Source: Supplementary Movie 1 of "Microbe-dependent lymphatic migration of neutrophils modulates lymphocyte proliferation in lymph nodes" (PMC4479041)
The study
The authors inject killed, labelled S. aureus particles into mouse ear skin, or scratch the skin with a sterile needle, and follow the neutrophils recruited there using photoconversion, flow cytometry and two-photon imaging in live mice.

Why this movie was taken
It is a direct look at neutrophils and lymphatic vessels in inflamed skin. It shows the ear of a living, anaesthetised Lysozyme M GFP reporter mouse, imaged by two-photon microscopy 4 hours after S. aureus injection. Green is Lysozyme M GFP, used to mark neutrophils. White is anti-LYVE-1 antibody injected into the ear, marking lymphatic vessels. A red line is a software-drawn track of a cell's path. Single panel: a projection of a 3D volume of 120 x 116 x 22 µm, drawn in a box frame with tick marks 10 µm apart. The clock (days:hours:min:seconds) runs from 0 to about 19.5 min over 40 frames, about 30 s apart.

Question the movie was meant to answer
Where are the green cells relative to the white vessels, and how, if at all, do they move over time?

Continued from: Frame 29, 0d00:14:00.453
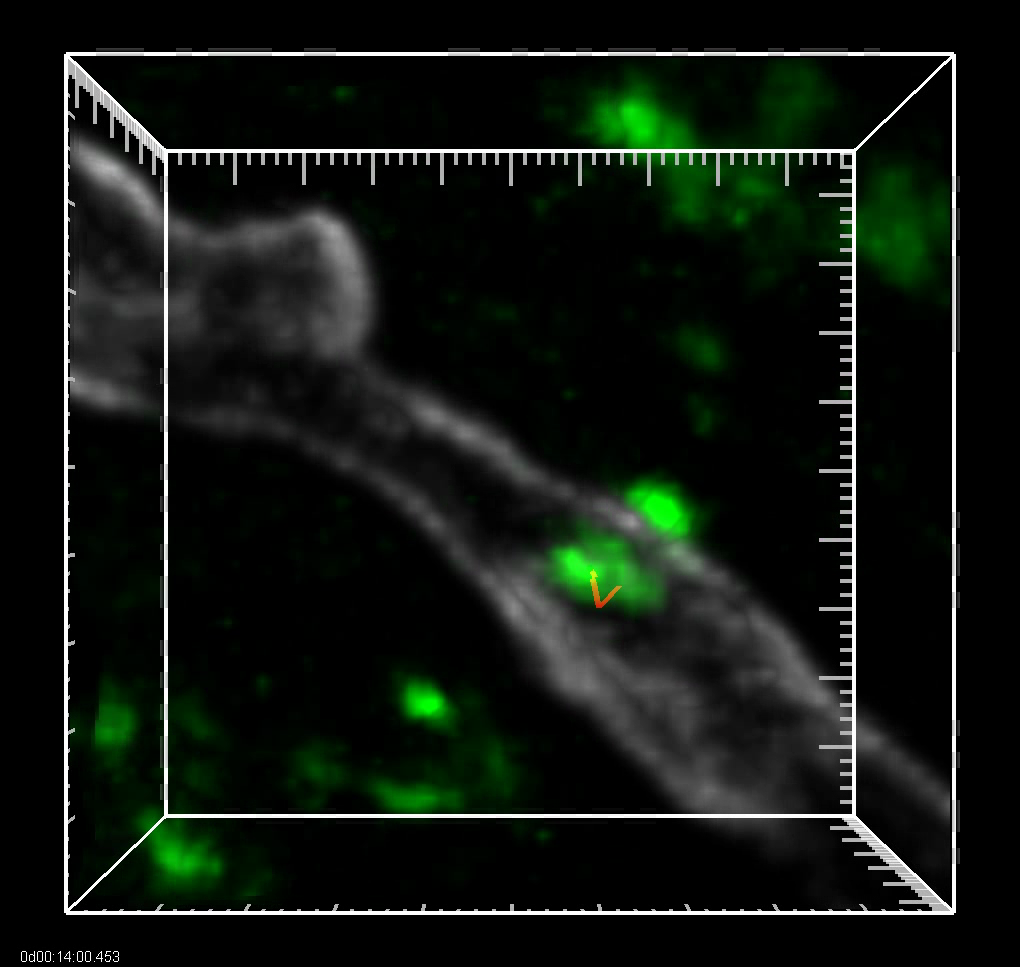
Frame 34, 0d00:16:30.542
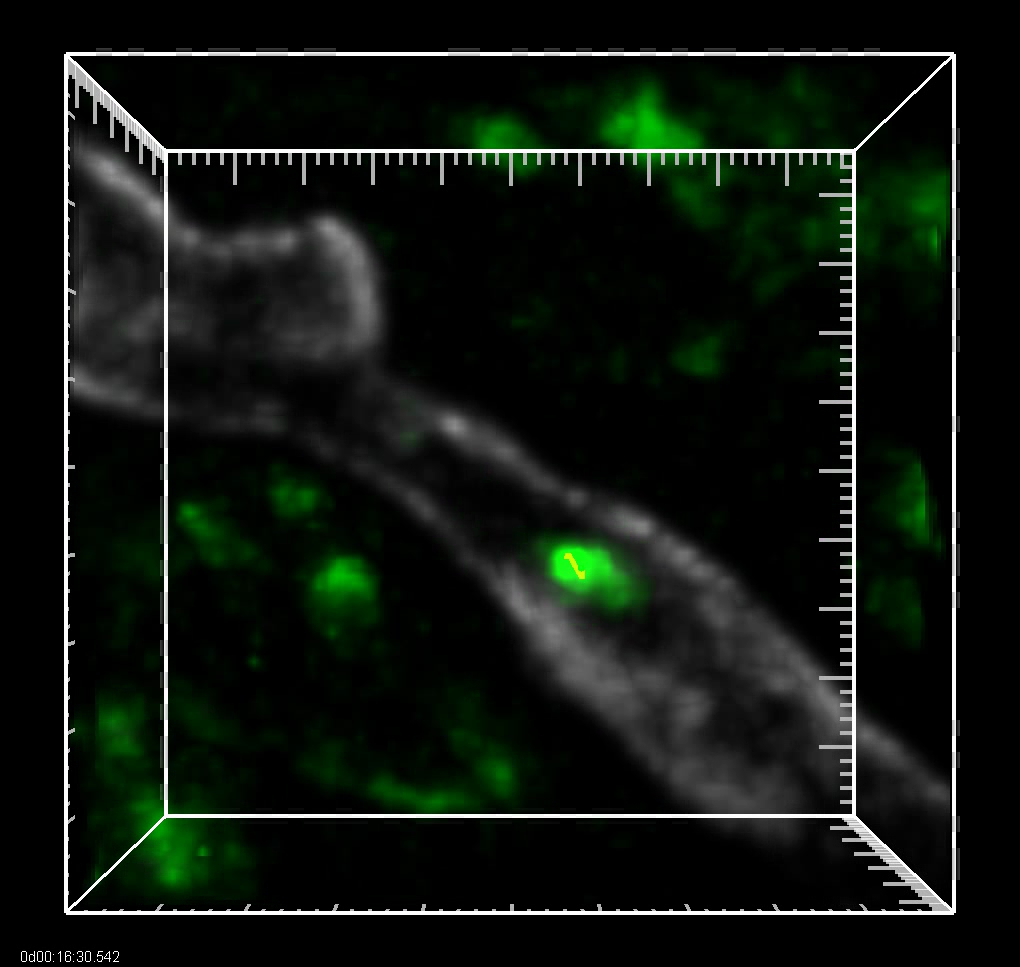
The second LysM-GFP cell probably passes the lymphatic rather than joining it. After reaching the near wall at 14:00, it seems to merge with the resident cell's signal at 14:30. By 15:00 a dimmer lobe extends toward the neck, and by 15:30 it is a separate body midway between the walls. By 16:00 that body is gone and a similar cell lies beyond the opposite wall, moving farther off by 16:30. GFP in the resident's signal rises by about half on merging and is back to its former level by 16:30, which favours two overlapping cells over a fragment or protrusion of the resident. If it is one cell, it crossed the vessel's width in about two minutes without pausing at the far wall. That fits crawling over or under the tube better than squeezing through endothelium twice, since a single crossing took neutrophils about 4.5 minutes in inflamed muscle (PMC5347029). The implied speed, over 20 µm/min, is faster than its approach, and other GFP cells lie beyond that wall, so its identity stays uncertain.

The resident cell stays within a few microns, alternating between compact and lobed shapes. Continued remodelling without displacement again suggests an adherent cell with no settled front, and argues against strong one-way lymph flow carrying it.

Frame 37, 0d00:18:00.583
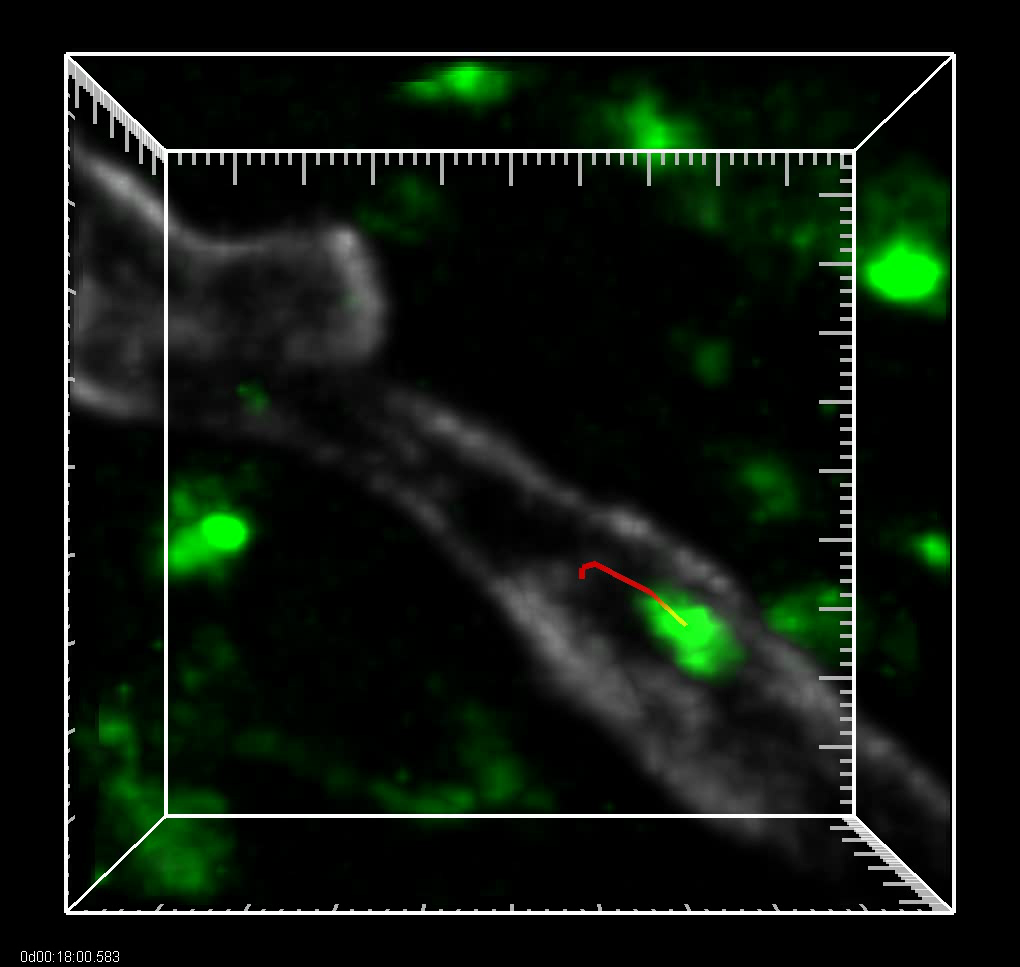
The GFP-bright cell in the lymphatic breaks out of its stall and makes its longest directed run so far away from the neck, along the near wall. It first stretches forward by 17:00 while its brightest end stays behind, so its centre advances only about 4 µm. By 17:30 the mass has gathered at the front, and by 18:00 it is elongated along the vessel. It covers about 18 µm, mostly in the last minute at roughly 14–15 µm/min, similar to cells in the dermis; the vessel shifts only about 1 µm. Extension before translocation again suggests crawling, probably on the endothelium, with a front now stabilised along the vessel axis. Lymph in capillaries elsewhere moves at 3–5 µm/s (PMC8161367), more than ten times faster than this run, so free carriage is unlikely. A pulse of lymph could still assist, since flow here is unmeasured.

Outside, another GFP cell lies beside the near wall by 18:00, perhaps one seen farther out at 17:00, but no entry is visible. Cells beyond the opposite wall turn over rapidly, so whether the earlier passing cell has left or is among them is unclear.

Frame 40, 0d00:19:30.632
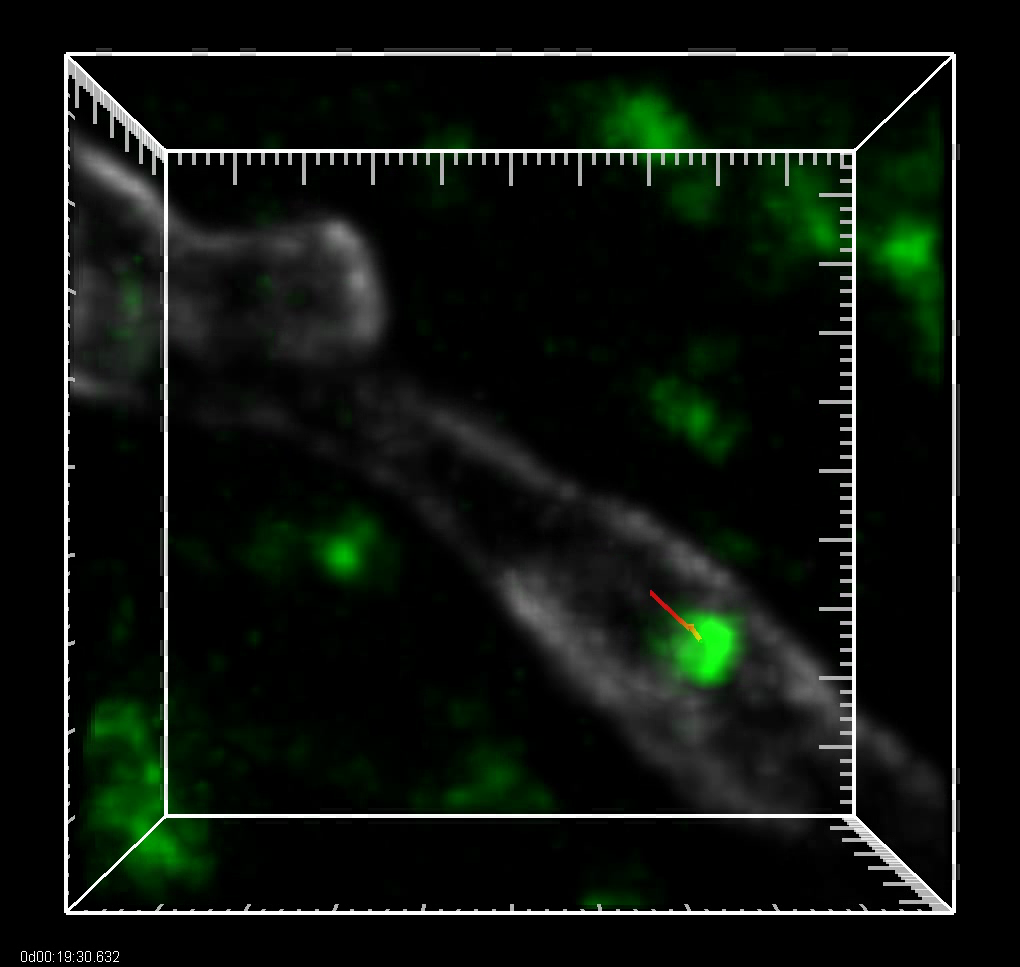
The GFP-bright cell in the lymphatic has ended its run near the near wall. It holds position for a minute, then shifts about 3–4 µm farther from the neck in the last 30 seconds, part of which could be tissue drift or its change of shape. It draws in from an elongated form to a compact, rounded body, with only dim signal trailing toward the neck, probably because the front lost grip and its rear caught up. Run, stall and rounding fit intermittent crawling better than continuous lymph transport. The cell has stayed within the LYVE-1 outline throughout, without a consistent direction.

In the dermis, the cell beside the near wall is gone by 18:30, with no path across the wall visible. A dimmer neighbour, if followed correctly, moves about 16 µm alongside the vessel toward the neck and ends hardly farther from the wall, so it shows neither attraction nor departure. Beyond the opposite wall, two bodies are apparent by 18:30. One travels alongside that wall at about 17 µm/min. The other may account for faint GFP overlapping the vessel's wider part beyond the neck at 19:00, largely faded by 19:30; a smaller GFP speck within the outline nearby also comes and goes. That could be entry, but passage over or under is equally plausible.

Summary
LYVE-1-positive endothelium forms a thin-walled lymphatic that drains inflamed dermis, while LysM-GFP cells, probably mostly neutrophils, patrol around it. One bright cell stays within the vessel outline throughout and behaves like an intermittent crawler. It shuttles back and forth until about 3:30, then works toward the neck in steps until about 8:30. There it stalls, roughly 25 µm from its start, and backs away after 10:00. It remodels almost in place from about 13:00 to 16:30, runs about 18 µm away from the neck by 18:00, then rounds up. It finishes within about 5 µm of where it began. Extension often precedes body movement, which fits protrusion at the front and contraction behind, though neither actin nor myosin is labelled. Outside, some cells cross the dermis at about 11–17 µm/min, while a few large or elongated ones stay put and may be macrophages. One cell reaches the wall at 14:00 but probably passes over or under the vessel. Distances could be about a fifth too large, because the stated volume and the tick marks disagree by that much.

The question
The movie answers this partly. Most LysM-GFP cells are outside the lymphatic, and one lies within its outline in every frame. It moves along the vessel in both directions with stalls and shape changes: compare 0:00, 6:00, 10:00, 16:30 and 19:30. This favours crawling along the lymphatic over steady carriage by lymph. Capillary lymph elsewhere flows at 3–5 µm/s, and leukocytes there crawl rather than being flushed away (PMC8161367); this cell's fastest run is about 0.25 µm/s. The luminal position is likely, because the cell repeatedly reverses and yet remains between the walls, but the projection does not prove it. Entry is not shown: the candidates near 11:00, 14:00–16:00 and 19:00 are all ambiguous, and the first two would be faster than the 4.5 minutes neutrophils took in inflamed muscle (PMC5347029). Lymph-flow direction is unknown, and one cell cannot show how common this behaviour is.

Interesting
First, the cell turns back where the vessel tapers toward the neck (8:30–12:30). The near wall's LYVE-1 line is also thin there from about 3:00 onward. The narrowing may hinder passage, or guidance cues may differ there. I have low confidence from one reversal. Tracking many cells across necks, with flow tracers and chemokine staining, would test it.

Second, its run at about 14–15 µm/min matches dermal cells, yet its net displacement is almost nil: roughly 5 µm for well over 100 µm of path, some of it shape change. In inflamed muscle most luminal neutrophils crawl with the flow, with a straightness near 0.4, and blocking TNFα makes them meander (PMC5347029). This cell may be searching without a stable front, delaying departure until stronger flow or a cue sets direction. I am moderately confident of the intermittency, but not its purpose. Longer imaging, with integrin or chemokine-receptor blockade and measured lymph flow, would help.

Third, LYVE-1 signal fades steadily from the first minutes along the whole vessel, losing about two thirds in the wide part and over four fifths at the neck. Stationary GFP cells lose roughly half their signal too, and LYVE-1 fades similarly in the paper's other movie. Photobleaching is most likely, with a focus shift perhaps adding to the loss at the neck. Antibody internalisation or LYVE-1 shedding, the latter reported in chronic inflammation (PMC6658538), is possible, but I have low confidence in a biological cause. Comparing uninflamed ears, unexposed regions and a second lymphatic marker would separate these.

